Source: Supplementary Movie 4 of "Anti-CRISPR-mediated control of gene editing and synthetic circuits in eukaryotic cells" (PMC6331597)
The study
The authors test phage anti-CRISPR proteins, which block Cas9, as tools in eukaryotic cells, including as parts of synthetic gene circuits.

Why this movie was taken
It follows single cells, or small clusters, carrying an incoherent feedforward loop (IFFL) circuit. The human HEK293T reporter cells have a stably integrated guide RNA and anti-CRISPR (AcrIIA4) construct and were transiently transfected with the activator VPR-dCas9, which is designed to switch on both GFP and AcrIIA4. Green is the GFP reporter. mCherry and BFP were also imaged; blue is probably BFP, but what it marks is not stated. Grey appears to be transmitted light. Each small square is a cell-centred crop chosen by automated tracking of spots in the GFP channel; squares are probably black when no track exists, so a square appearing or vanishing need not be a cell arriving or dying. Traces with fewer than 12 spots were discarded. The printed clock is in hours, probably since transfection; usable frames run from 16.5 to 72.0 h, apparently 0.5 h apart. Scale bar 50 µm.

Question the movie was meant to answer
How does GFP in individual cells behave over time after the circuit is triggered, and how alike are the cells?

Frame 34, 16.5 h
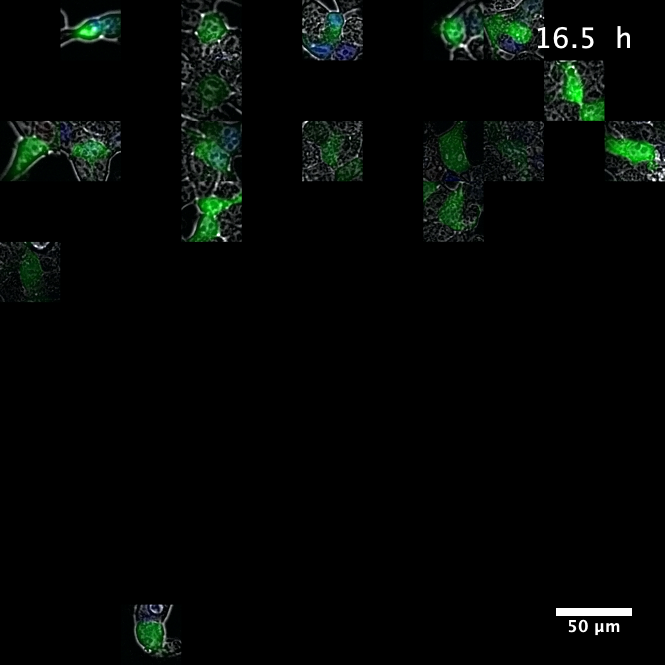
These HEK293T cells carry a circuit that switches itself on and then restrains itself. VPR-dCas9, delivered on transient DNA, pairs with the guide RNA made from the integrated construct and recruits transcription machinery to the GFP and AcrIIA4 promoters. AcrIIA4 is known from other work to bind guide-loaded Cas9 where it would contact the PAM, keeping it off DNA (PMC5832863). Activation should therefore come first and repression after a delay, while AcrIIA4 is transcribed, translated and accumulates. The expected output is a GFP pulse, though a stable GFP would fade only slowly, through dilution by division and turnover, even after its promoter shuts off. Loss of transfected DNA could also lower GFP, so a decline alone would not prove AcrIIA4 action.

The activating arm starts within this interval. No cell is bright enough to track before 8.5 h; cells then enter faint one by one, and several brighten steadily from about 11 to 16.5 h, when some eighteen cells or small clusters are followed. GFP fills the cell bodies but ranges from barely above background to very bright, probably reflecting unequal plasmid dose and different start times. Some neighbours carry the probable BFP signal with little GFP. Most cells look attached, spread or elongated, beside other cells. AcrIIA4 itself is not visible, so whether repression has begun cannot be told yet.

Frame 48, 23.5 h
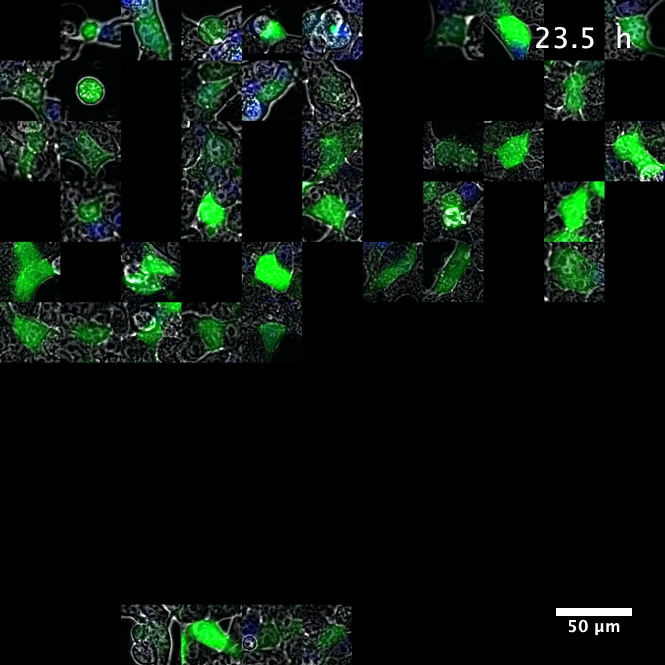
The activating arm still dominates, but the cells are now diverging. One cell barely above background at 16.5 h climbs steadily to strong GFP, and another, first tracked faint at about 17.5 h, is among the brightest by 23.5 h, so VPR-dCas9 is driving reporter synthesis faster than GFP is lost. Other cells stay dim or flat, and one that was bright at the start has clearly faded. That early fall fits AcrIIA4 repression, but plasmid loss or growth dilution could do the same.

Division contributes too: one cell rounds up near 20 h and is two-lobed and dimmer by 21 h, probably two daughters sharing its GFP. Many more cells are tracked, several entering faint, as expected of late starters, although one entered already bright. One strongly expressing cluster rounds and then looks broken and refractile, suggesting death, whose cause is unknown. A detached-looking round cell nonetheless keeps gaining GFP.

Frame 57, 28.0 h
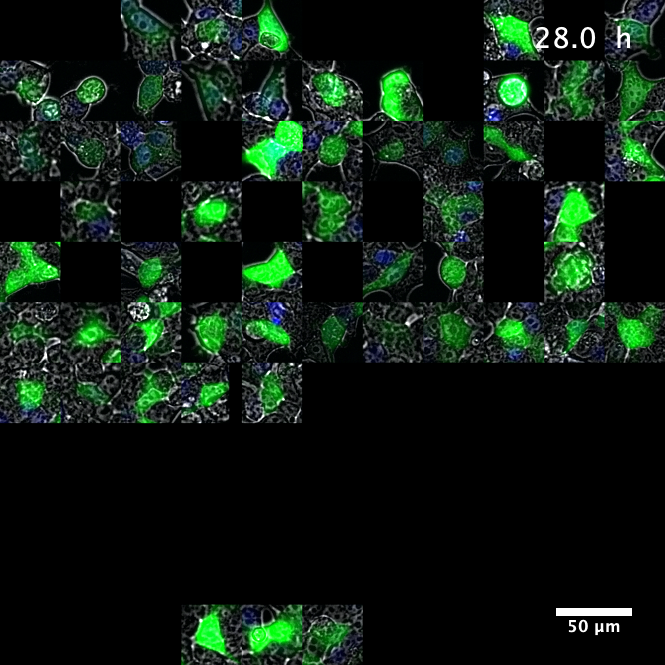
The cells show no shared GFP pulse; each is balancing reporter synthesis against losses on its own schedule, and activation no longer leads. Of 44 cells or clusters that can be compared, nine gain more than 30% in GFP, thirteen lose as much and the rest hold. One dim, well-spread cell brightens gradually through 28 h and several strong expressers stay bright, while about six early, mostly weak expressers have already risen and come back down, each an individual pulse. Newly tracked cells enter mostly dim to moderate, though one bright pair joins near 27 h.

Division accounts for some falls. One moderately bright cell rounds by 25 h, is two-lobed by 25.5 h, and by 28 h its apparent daughters have spread and dimmed; another follows the same course about an hour earlier. Rounding thickens a cell, so part of this rise and fall is geometry; splitting alone shares GFP without lowering its concentration. The detached-looking round cell, which touches attached neighbours from about 26 h, also fades with no obvious division, which fits promoter shut-off by AcrIIA4 but also plasmid loss.

The earlier inference of death needs caution: two crops lose refractile material while intact GFP cells remain, so it may have belonged to overlying neighbours, or tracking shifted.

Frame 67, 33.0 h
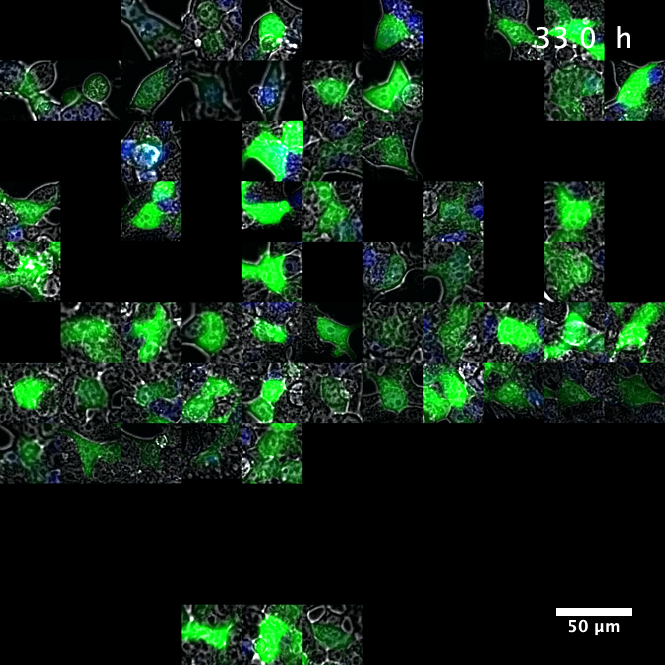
The population still makes no common GFP pulse: VPR-dCas9 is only now winning in some cells while others decline. One cell, barely above background at 29.5 h, climbs steadily to strong GFP by 33 h, rapid net synthesis from a late start. Most newcomers are dim, whereas a moderate expresser fades gradually until its track ends after 32 h, and one bright cluster has also dimmed. These slow losses without obvious division suit AcrIIA4 shutting off the promoter, but plasmid loss remains possible.

Division does not by itself end strong expression. One bright cell rounds near 29.5 h, is two-lobed by 30.5 h, and its apparent daughters spread by 33 h still bright, as expected if they share GFP at unchanged concentration.

Another bright cell, already round when first tracked at 25 h, is still round at 32 h. That is longer than mitosis usually lasts, so it may be arrested, stressed or detached; its track then ends, leaving its fate unknown. The once-detached round cell becomes irregular at 31.5 h and by 32 h has a small, smooth, GFP-filled sphere at its edge, which swells to about 10 µm by 33 h. It probably pushed out a membrane bleb filled with cytosol, a sign of stress or dying. Refractile, BFP-rich bodies beside a dim cell are probably dying neighbours.

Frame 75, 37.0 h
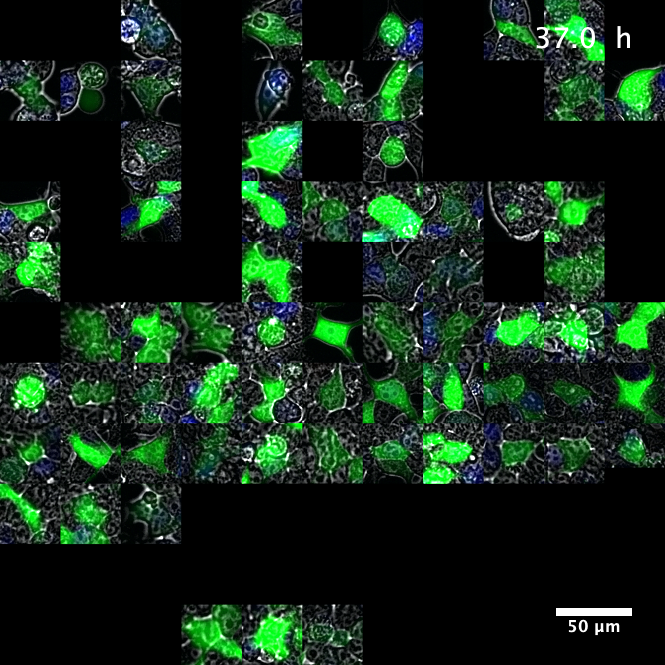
Individual cells are running the circuit in opposite directions, so VPR-dCas9 activation is still starting or strengthening in some while output falls in others. One isolated, spread cell goes from moderate to very bright GFP between 33 and 37 h, and another, barely above background, becomes strong. Neither visibly rounds, so cell thickening hardly explains these rises; net reporter synthesis does. Late activation may reflect delayed plasmid entry into the nucleus.

Two bright cells lose much of their GFP over the same four hours. One rounds near 34.5 h and then spreads, so geometry explains part of its fall; the other dims without clear division, as AcrIIA4 repression, plasmid loss or growth dilution would predict.

Division continues at both extremes: one very bright cell rounds at 34.5 h, is two-lobed by 35 h and spreads still bright, while a dim one rounds at 35 h and is paired by 37 h. The smooth, dim sphere that appeared beside the round cell at 32 h stays against it and grows to about 14 µm by 37 h, as wide as the cell body; its even GFP, without granules, fits a large bleb rather than a separate cell.

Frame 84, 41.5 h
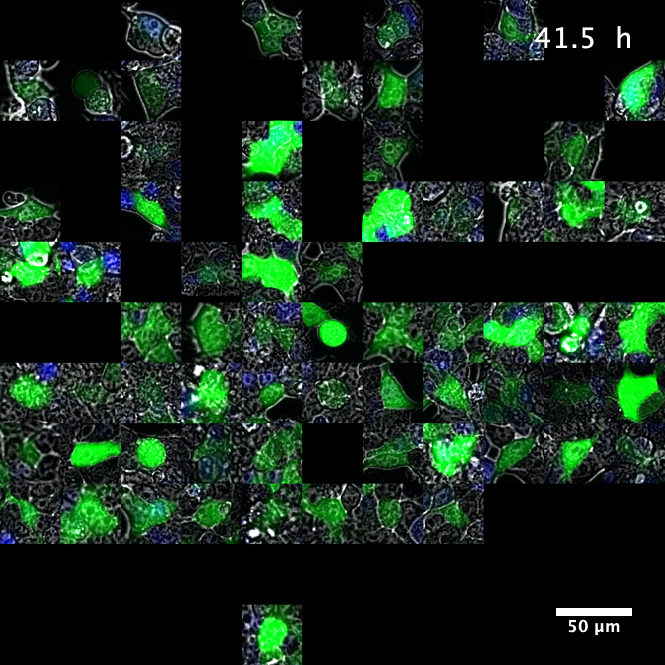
The balance has shifted toward GFP loss, still without synchrony: over these 4.5 h about five cells or clusters lose more than 30% of their GFP for each one that gains as much. By 41.5 h some 22 have risen and then fallen well below their own peaks, so individual pulses are now common even though they are not aligned. A bright cluster whose cells round at 39 to 40 h spreads by 40.5 h and looks much dimmer, so geometry contributes, but a bright attached cell that stays compact also loses GFP steadily without obvious division. AcrIIA4 repression predicts such a fall, as do plasmid loss and growth dilution.

Activation persists elsewhere: two dim-to-moderate, spread cells brighten. One does so by 40 h, before rounding at 41 h, so its early rise is net synthesis rather than thickening. The isolated bright cell holds high GFP, then rounds abruptly between 41 and 41.5 h, probably entering mitosis; high expression has not stopped it from cycling.

A dim cell rounds by 38 h and remains round through 41.5 h, suggesting mitotic delay, stress or detachment. One bright cluster becomes compact and refractile, probably dying. The smooth, dim sphere stays against its round cell and widens slowly to about 16 µm, as an inflating bleb would.

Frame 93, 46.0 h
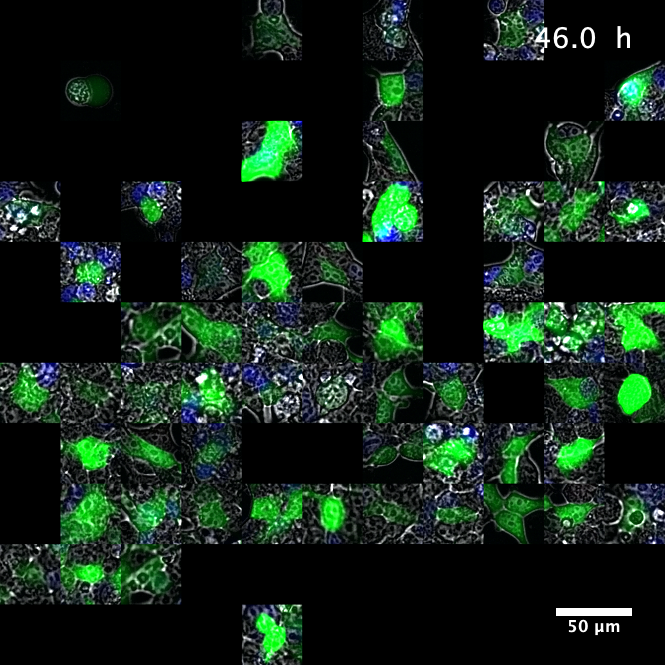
Division and death now shape individual GFP traces as much as the circuit does, while expression stays unsynchronised and falls outnumber rises about four to one. Two bright cells that were round at 41.5 h split by 42 h, confirming mitosis, and their apparent daughters spread and dim. Much of that fast drop is flattening, though their continued low output could include AcrIIA4 repression. Another strong expresser rounds at 43 h, is paired by 43.5 h and is still bright at 46 h, so division alone does not end expression.

VPR-dCas9 is still winning in a few cells: one nearly dark, spread cell reaches moderate GFP by 46 h without rounding. Others, including a bright cluster, fade gradually with no clear division, which suits AcrIIA4 shut-off, plasmid loss or growth dilution.

The compact, refractile cluster breaks into dim, granular bodies, supporting death and probably GFP leakage through failing membranes. The dim round cell stays round to 43.5 h, more than five hours, pinches into an angular, waisted shape at 44 h, and is a single round body again by 44.5 h. That resembles a delayed mitosis whose cytokinesis failed, though DNA is not labelled. The smooth sphere now broadly overlaps its granular round cell, consistent with a bleb that is still joined to it.

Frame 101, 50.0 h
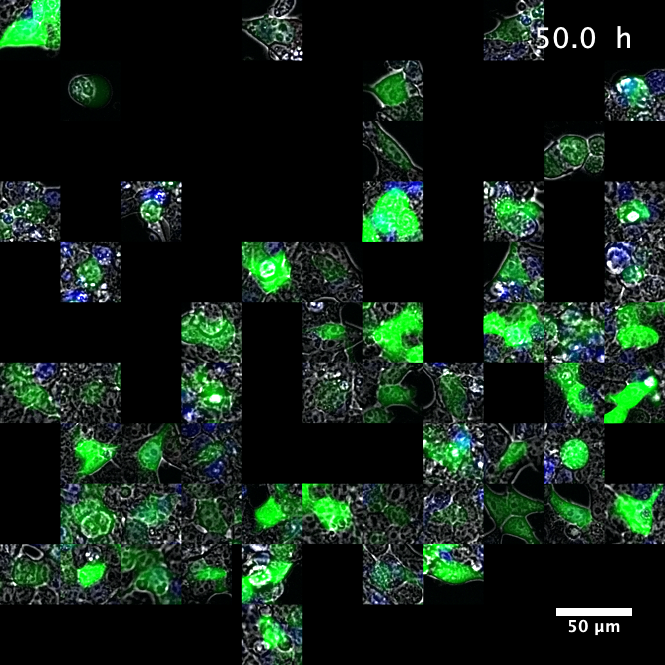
The circuit still gives no common fall at two days: VPR-dCas9 activation is ahead in about one followed cell in six while slightly more decline. One cell goes from faint to very bright GFP between 46 and 50 h while attached, and a newcomer, dim at 46.5 h, reaches moderate GFP without rounding. Such late gains imply that active VPR-dCas9 persists in these cells and AcrIIA4 has not yet closed their promoters.

Cells divide in the middle of their rise or plateau. A moderate, spread cell rounds at 47 h and is paired by 48 h, yet GFP summed over its apparent daughters keeps climbing to 50 h, so synthesis outlasts the division. The very bright cell rounds by 46.5 h, becomes two joined bodies at 47 h and both spread still bright, so this was mitosis too. Another strong expresser rounds by 48.5 h and is still round at 50 h, perhaps in mitosis, with no split yet.

Elsewhere, attached cells fade gradually without clear division, as AcrIIA4 shut-off, plasmid loss or growth dilution would predict. Some losses look different: one bright cluster turns lumpy and fragmented by 50 h, and the already broken one keeps dimming. Failing cells probably leak GFP, so these falls should not be read as repression.

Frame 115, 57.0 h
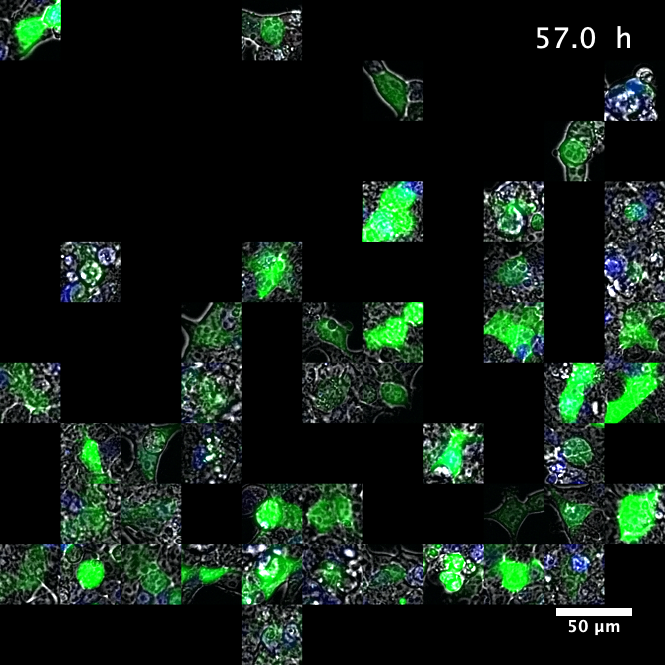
GFP loss is now more widespread, yet VPR-dCas9 activation is still beginning or strengthening in a few cells. One newcomer, moderate at 53.5 h, becomes very bright by 57 h, a rise too gradual to be explained by mitotic rounding alone. By contrast, a flat, star-shaped cell that stays attached dims steadily with no division seen; geometry hardly explains that loss, but AcrIIA4 shut-off, plasmid loss or turnover could.

Another strong expresser compacts by 53.5 h, is spherical at 54.5 h, then spreads into two dimmer, apparent daughters by 57 h, so flattening probably contributes to its fall. The bright round cell seen at 50 h instead fades for seven hours without splitting, which weakens the mitosis reading.

One bright cluster breaks up into smooth, GFP-filled spheres by 54.5 h, probably death-associated blebs whose membranes still hold GFP. High GFP therefore need not mean a healthy cell. Elsewhere, two expressers turn granular and refractile as GFP drops, probably dying rather than simply being repressed.

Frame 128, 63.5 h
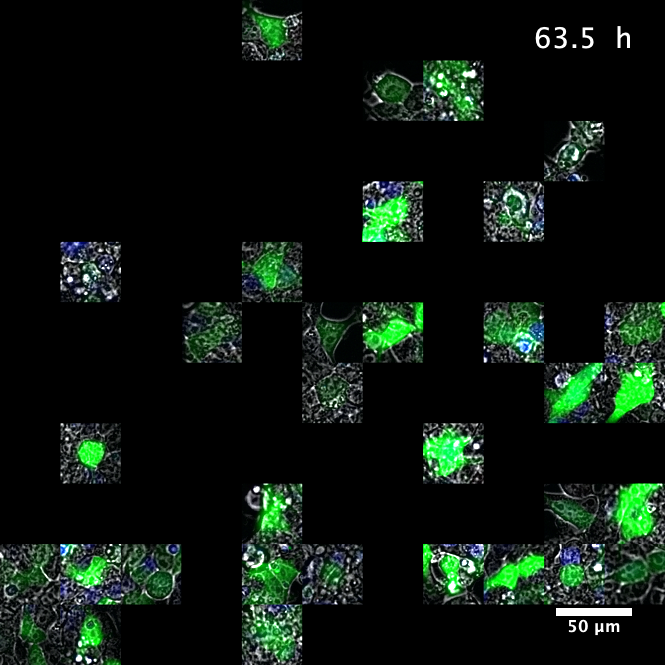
Decline still predominates among the followed cells, about half of which lose more than 30% of their GFP while only a few gain, so VPR-dCas9 activation has nearly ended but not everywhere. One attached, angular cell brightens until about 59 h, partly by drawing in, then holds its GFP as it spreads again to 63.5 h, so its total content has at least been maintained. A dim patch of attached cells brightens gradually from about 60.5 h, too slowly for rounding and consistent with late synthesis, although which cell is followed there is uncertain. By contrast, an attached moderate expresser and a strong cluster dim gradually with no clear division, as AcrIIA4 shut-off, plasmid loss or growth dilution would predict.

Cells are still cycling. A dim one rounds at 58 h and is paired by 59 h, while a very bright round one becomes two-lobed around 60 h and its apparent daughters spread still bright.

Death gives a faster fall. One round cell holds its GFP to 60 h and is gone by 60.5 h, leaving only refractile granules among GFP-poor neighbours. That is far too abrupt for stopping synthesis of a stable reporter; the cell probably lysed or detached. A very bright newcomer likewise breaks into dimmer material with bright vesicles within two hours. Fewer tracks remain, but lost tracks cannot be counted as deaths.

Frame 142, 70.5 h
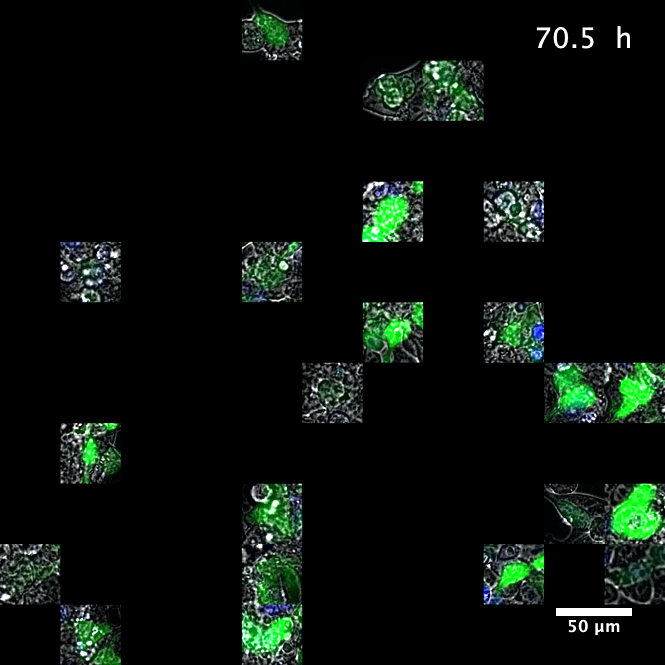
Reporter loss now outweighs synthesis in most followed cells, but the circuit has not reached a common off state. One attached moderate expresser dims gradually with no clear division, and a strong spread cell loses some GFP, as AcrIIA4 shut-off, plasmid loss or dilution would predict. A few cells, including a large cluster, remain very bright to 70.5 h, so high output can last for many hours, although their displayed signal is partly clipped and slow losses could be hidden. One group of attached cells, already brightening at 63.5 h, goes on gaining GFP to about 68 h and then holds. That slow rise suggests continuing synthesis, but a bright cell along one edge, distinct from about 65 h, adds to it, so some of the gain may be a neighbour moving in.

Cells still divide at both expression levels. A bright cell that is round by 63.5 h splits by 64.5 h and flattens, dimming at first, then the followed portion brightens again as it compacts. A dim cell rounds at 67 h, looks paired at 68 h and spreads by 69.5 h, still dim.

Death continues too: one cluster separates into round, GFP-filled bodies, while a once-flat dim cell rounds and turns lobed and refractile by 70.5 h, probably blebbing.

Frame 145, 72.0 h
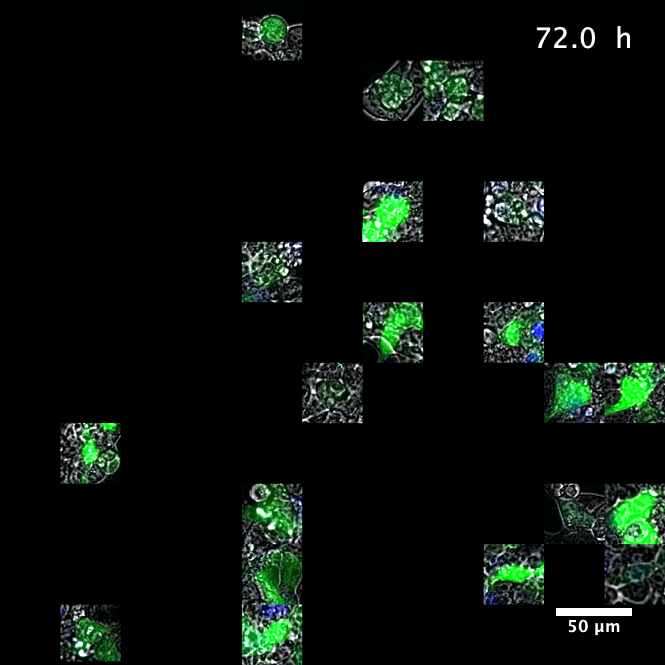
The circuit ends the recording as unsynchronised as it began: at 72 h, GFP still ranges from near background to very bright in attached cells. The brightest clusters barely change over this last 1.5 h, as expected of a long-lived reporter and of a display that is partly clipped, so their brightness does not show that VPR-dCas9 is still active.

The visible changes are largely in cell shape. One moderate, spread expresser draws in by 71 h and is spherical by 72 h, probably entering mitosis. A cell beside BFP-rich neighbours brightens while compacting, and a strong cell dims while spreading; thickness alone could explain much of both, so neither is clear evidence of switching. The lobed cell stays lobed and keeps its GFP, so if it is blebbing, its membrane has probably not yet failed.

Overall, individual cells rise and fall on different schedules, many of them as a single pulse. In the companion movie of CRISPRa without the feedback, GFP spreads through far more of the field until about 54 h and stays high to 72 h, and with constitutive Acr almost no GFP appears. Plasmid loss and dilution did not produce an early population-wide fall there, which makes AcrIIA4 a likelier cause of the losses here. Tracked single cells from that control are still needed to prove it.

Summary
This HEK293T circuit uses VPR-dCas9, paired with the integrated guide RNA, to activate GFP and its own inhibitor, AcrIIA4. From other work, AcrIIA4 keeps guide-loaded Cas9 off DNA (PMC5832863), so GFP synthesis should rise and then stop after a delay, leaving stable GFP to fade slowly.

The first trackable GFP appears faintly at 8.5 h, and about eighteen cells or clusters are followed by 16.5 h. Rises outnumber falls about two to one until 23.5 h, the two are nearly balanced to 33 h, and from 37 h falls predominate, about five to one between 37 and 41.5 h and still more after 57 h. Between 44 and 57 of 116 tracks, depending on the measure, rise and then fall below 60% of their own peak, so individual pulses are common. Their peaks spread mostly from about 19 to 50 h. A few clusters stay very bright to 72 h. Division reshaped traces throughout: cells rounded, split and spread, often dimming as they flattened. Death added abrupt losses, mainly from 46 h. AcrIIA4 itself was never visible.

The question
The movie shows that many cells give a GFP pulse but that the pulses are not aligned. Typical pulses last about 11 h at half height. Other cells rise late (46–50 h, 53.5–57 h), only fade while followed, or hold high output to 72 h. The median track lasts 20 h, so many traces are cut short, and the brightest cells are clipped in the display.

This movie alone does not show that AcrIIA4 causes the declines; plasmid loss, dilution, flattening and death could contribute, and tracking on GFP biases which cells are seen. The companion movies help. With CRISPRa alone, GFP area grows to about 54 h and loses only about a seventh by 72 h; in the IFFL field it stays near twentyfold smaller, peaks near 32–36 h and then loses about a third; with constitutive Acr it is almost absent. This favours AcrIIA4 feedback, but these are single fields, partly clipped, and the control cells were not tracked.

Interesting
BFP and GFP are often mismatched: BFP-rich cells beside GFP expressers show little GFP at 16.5, 33 and 57 h. In the companion IFFL and constitutive-Acr fields BFP is absent for the first 6 h and appears by 12 h, even where GFP is blocked, so it probably comes from the transfected DNA rather than from circuit output. BFP-rich, GFP-poor cells may then have been repressed early, lacked active VPR-dCas9 or been dying. Confidence is moderate for the mismatch and low for the cause; staining for VPR-dCas9 and AcrIIA4 with a viability dye would test this.

Some cells stay round for hours without a visible split (25–32 h, 48–57 h), although others divide within an hour. One, round from 38 to 43.5 h, pinches at 44 h and is single again by 44.5 h, as if cytokinesis failed. Confidence is moderate that this is not ordinary mitosis; a chromatin marker and mock-transfected controls would help.

Stressed or dying cells lose GFP in different ways. One pushes out a smooth GFP-filled sphere at 32 h that grows to about 16 µm by 41.5 h, another cluster becomes such spheres at 54.5 h, while one round GFP cell is lost within half an hour (60–60.5 h). Membrane failure may come late in some and early in others. Confidence is moderate for death and low for mechanism; annexin V, a membrane-impermeant dye and caspase inhibition would help.

